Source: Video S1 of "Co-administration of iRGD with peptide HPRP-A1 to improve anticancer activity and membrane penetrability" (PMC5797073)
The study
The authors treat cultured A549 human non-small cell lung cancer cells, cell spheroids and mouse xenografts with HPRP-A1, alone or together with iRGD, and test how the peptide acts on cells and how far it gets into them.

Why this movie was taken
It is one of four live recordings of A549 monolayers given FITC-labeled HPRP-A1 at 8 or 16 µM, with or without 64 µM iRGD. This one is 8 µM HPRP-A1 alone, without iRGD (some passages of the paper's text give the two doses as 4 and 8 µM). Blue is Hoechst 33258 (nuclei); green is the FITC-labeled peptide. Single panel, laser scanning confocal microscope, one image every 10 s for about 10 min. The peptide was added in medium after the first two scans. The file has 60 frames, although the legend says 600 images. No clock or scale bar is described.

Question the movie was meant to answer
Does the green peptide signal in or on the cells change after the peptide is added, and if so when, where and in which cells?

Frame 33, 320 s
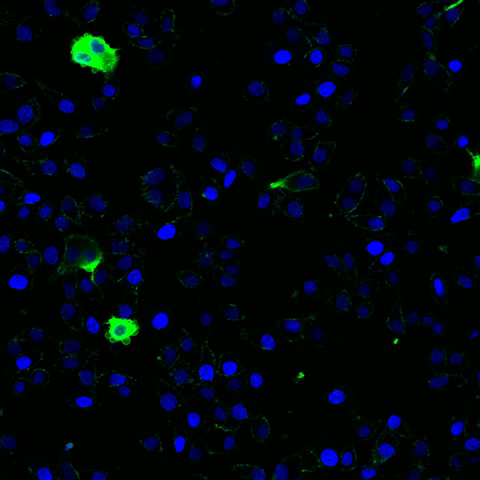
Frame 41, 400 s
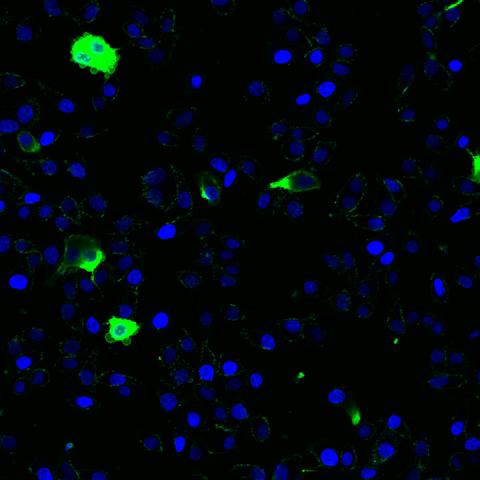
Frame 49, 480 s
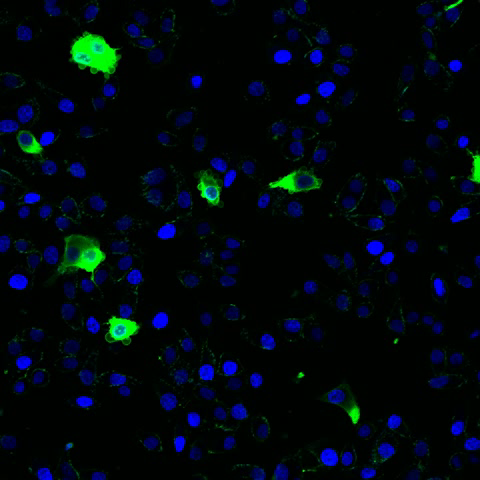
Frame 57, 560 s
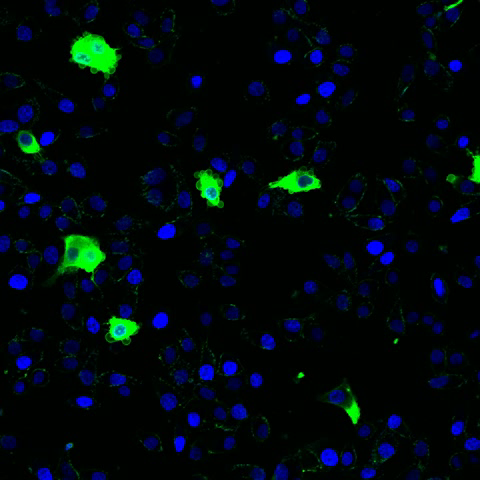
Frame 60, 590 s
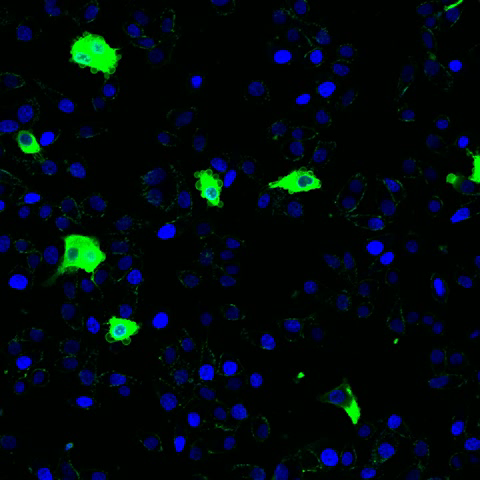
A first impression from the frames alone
The nucleus dims and widens in Hoechst before peptide reaches it. Seen: as FITC builds up at the process tip, the distant nucleus loses Hoechst signal (about 30% by 480 s and about half by the end, as noted) and looks wider, while remaining essentially free of FITC. Unloaded nuclei stay nearly constant. Inference: an ionic, osmotic or calcium signal outruns the peptide and decondenses or swells the nucleus. The lack of nuclear FITC argues against peptide displacing Hoechst from DNA or quenching it.

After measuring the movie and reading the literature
Nuclei dim as peptide breaches the cell
In about half to two thirds of the lung cancer cells that this anticancer peptide floods at the higher dose, the DNA stain in the nucleus fades before the green peptide can be seen inside that nucleus, usually with a brief widening of the nucleus.

No z-stack, calcium, volume or second DNA marker exists for these movies, so what follows establishes order, not cause.

In one cell of Video S1, peptide enters at the tip of a process at frames 31-33. Its nucleus begins to lose Hoechst at frames 35-37 and ends 52% dimmer, with 49% less integrated signal, while nuclear FITC stays at baseline. Peptide reaches the nuclear rim at about frame 40, when only 12% of Hoechst has gone. The reader was right that dimming precedes nuclear peptide, but most of it does not precede peptide beside the nucleus. Widening in this cell is slight and transient.

The other movies supply numbers. Before nuclear FITC becomes visible, Hoechst falls by more than 10% in 37 of 54 loaded cells in S3 and 44 of 79 in S4, against 7 of 300 and 2 of 288 matched draws from unloaded nuclei. Dimming with widening occurs in 30/54 and 36/79, against 0/300 and 2/288. With a stricter limit on nuclear FITC the dimming counts drop to 31/54 and 30/78, so undetected nuclear peptide is not excluded. Widening by itself is weak evidence, since about a quarter or more of unloaded draws pass. Dimming before peptide reaches the rim is a minority, 7/54 and 7/79. S2 is not usable.

Nuclei lying against a flooded neighbour, with green at their edge, mostly stay bright: 4 of 33 in S3 and 3 of 60 in S4 end below 0.9 (7/33 and 1/60 without normalisation). Green spill and colour compression therefore do not explain the effect.

I infer membrane permeabilisation: swelling dilutes the dye, which accounts for most early dimming at 16 uM if swelling is isotropic, and the index cell additionally loses dye, brightness or focus. Edges sharpen, which argues against simple defocus. Against simple leakage, Hoechst later rebounds above its start in 48/54 and 78/82 cells. Coarser texture in 38/54 and 68/82, though only 1/6 in S1, points to clumping rather than decondensation.

The paper uses Hoechst only to mark nuclei; text, Figs 4, 5 and 6 and the supplement give no Hoechst time course. The nearest paper opened describes swollen nuclei with clumped chromatin in oncosis, and permeabilised nuclei swell osmotically. What remains new is the order of events for this peptide, a modest result.

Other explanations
1. Focal shift as the cell rounds up. For: one optical plane; could explain the index cell's integrated loss. Against: index edge sharpness rises 0.27 to 0.30 and nucleoli clear; unloaded and neighbouring nuclei stay put. Untestable without z. About 20% in the index cell, 10-15% overall.

2. Ionic or calcium signal outrunning peptide and decondensing chromatin (the reader's idea). For: index Hoechst turns down 30-50 s before rim FITC; 14 of 133 S3/S4 cells also dim before rim FITC, well above the null. Against: that is only about 1 in 10; texture rises (38/54, 68/82), pointing to clumping. No ion or calcium measurement. About 20% as contributor, under 10% as sole cause.

3. Peptide below the nuclear detection limit displacing or quenching Hoechst. For: tightening the nuclear FITC limit from 5 to 3 levels lowers the counts (37 to 31 of 54; 44 to 30 of 79), and the video is 8-bit and compressed. Against: index nuclear FITC is flat while half the Hoechst goes; Hoechst rises when nuclear FITC is high. About 12%.

4. Green spill or codec. Against: neighbours with green rims mostly keep Hoechst and the simulation fails to reproduce it. Under 3% for dimming; the rebound is less secure.

5. Bleaching. Against: unloaded nuclei median 0.96-1.0 in S1 and S3. Under 3%.

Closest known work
Nearest: PMC11393741 (passages opened), review of oncosis: nuclear dilatation with chromatin clumping, blebbing and membrane failure. Same: swelling, blebs, coarser texture. Left as new: the order and timing in live cells, Hoechst dimming with brief swelling before visible nuclear peptide, for this peptide.

PMC12807876 (passages opened): nuclei of digitonin-permeabilised cells swell when colloid osmotic balance is lost. Same: permeabilisation then swelling. Differs: controlled buffers, no DNA-dye loss.

PMC7948979 (passages opened): H33258 crosses intact membranes poorly; raised calcium increases uptake with dye in the bath. Opposite sign and dye gradient.

PMC5333355 (passages opened): FITC-PuroA in live Candida; the peptide label's lifetime is quenched at the nucleus. Similar order-of-events study, but peptide is in the nucleus.

PMC4583266 (passages opened): FITC-HPRP-A1 in DAPI-stained HeLa every 30 s; passages read report uptake and LDH, not stain loss.

PMC6839859 (passages opened): HPRP-A1 with FITC-kla; Hoechst 33258 as a marker at 1 h.

PMC3599614 (passages opened): Hoechst 33342 live imaging; mentions swollen nuclei in necrosis, no rapid dimming.

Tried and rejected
Cannot be run here: z-stack integration, calcium, volume, H2B marker, unlabelled peptide. S2 set aside (whole field dims; 3/10 pass against one control). Rejected: bleaching, lateral drift, saturation, chroma bleed, green spill from neighbours. Lasting widening of the index nucleus rejected with three area measures; fixed threshold shrinks, relative thresholds gain slightly. Widening alone rejected as evidence because 25-34% of unloaded draws pass it. A general lead over rim peptide rejected: 7/54 and 7/79. Texture increase not general: 1/6 in S1. A search for more cells like the index one (own green rim, empty nucleus) by rim coverage found two in S4, neither dimming (ends 0.96 and 1.0); but both lie near the left edge, their identity was not checked by eye, and the index cell itself fails the rim criterion, so that search is not informative. FITC outline of the index cell failed (mask was background), so rings around the nucleus were used; the 'tip' value in checks missed the spot, corrected in a check. In S3 the neighbour count below 0.9 depends on normalisation (4/33 or 7/33). Cytoplasmic blue where FITC is saturated is 1-3 grey levels.

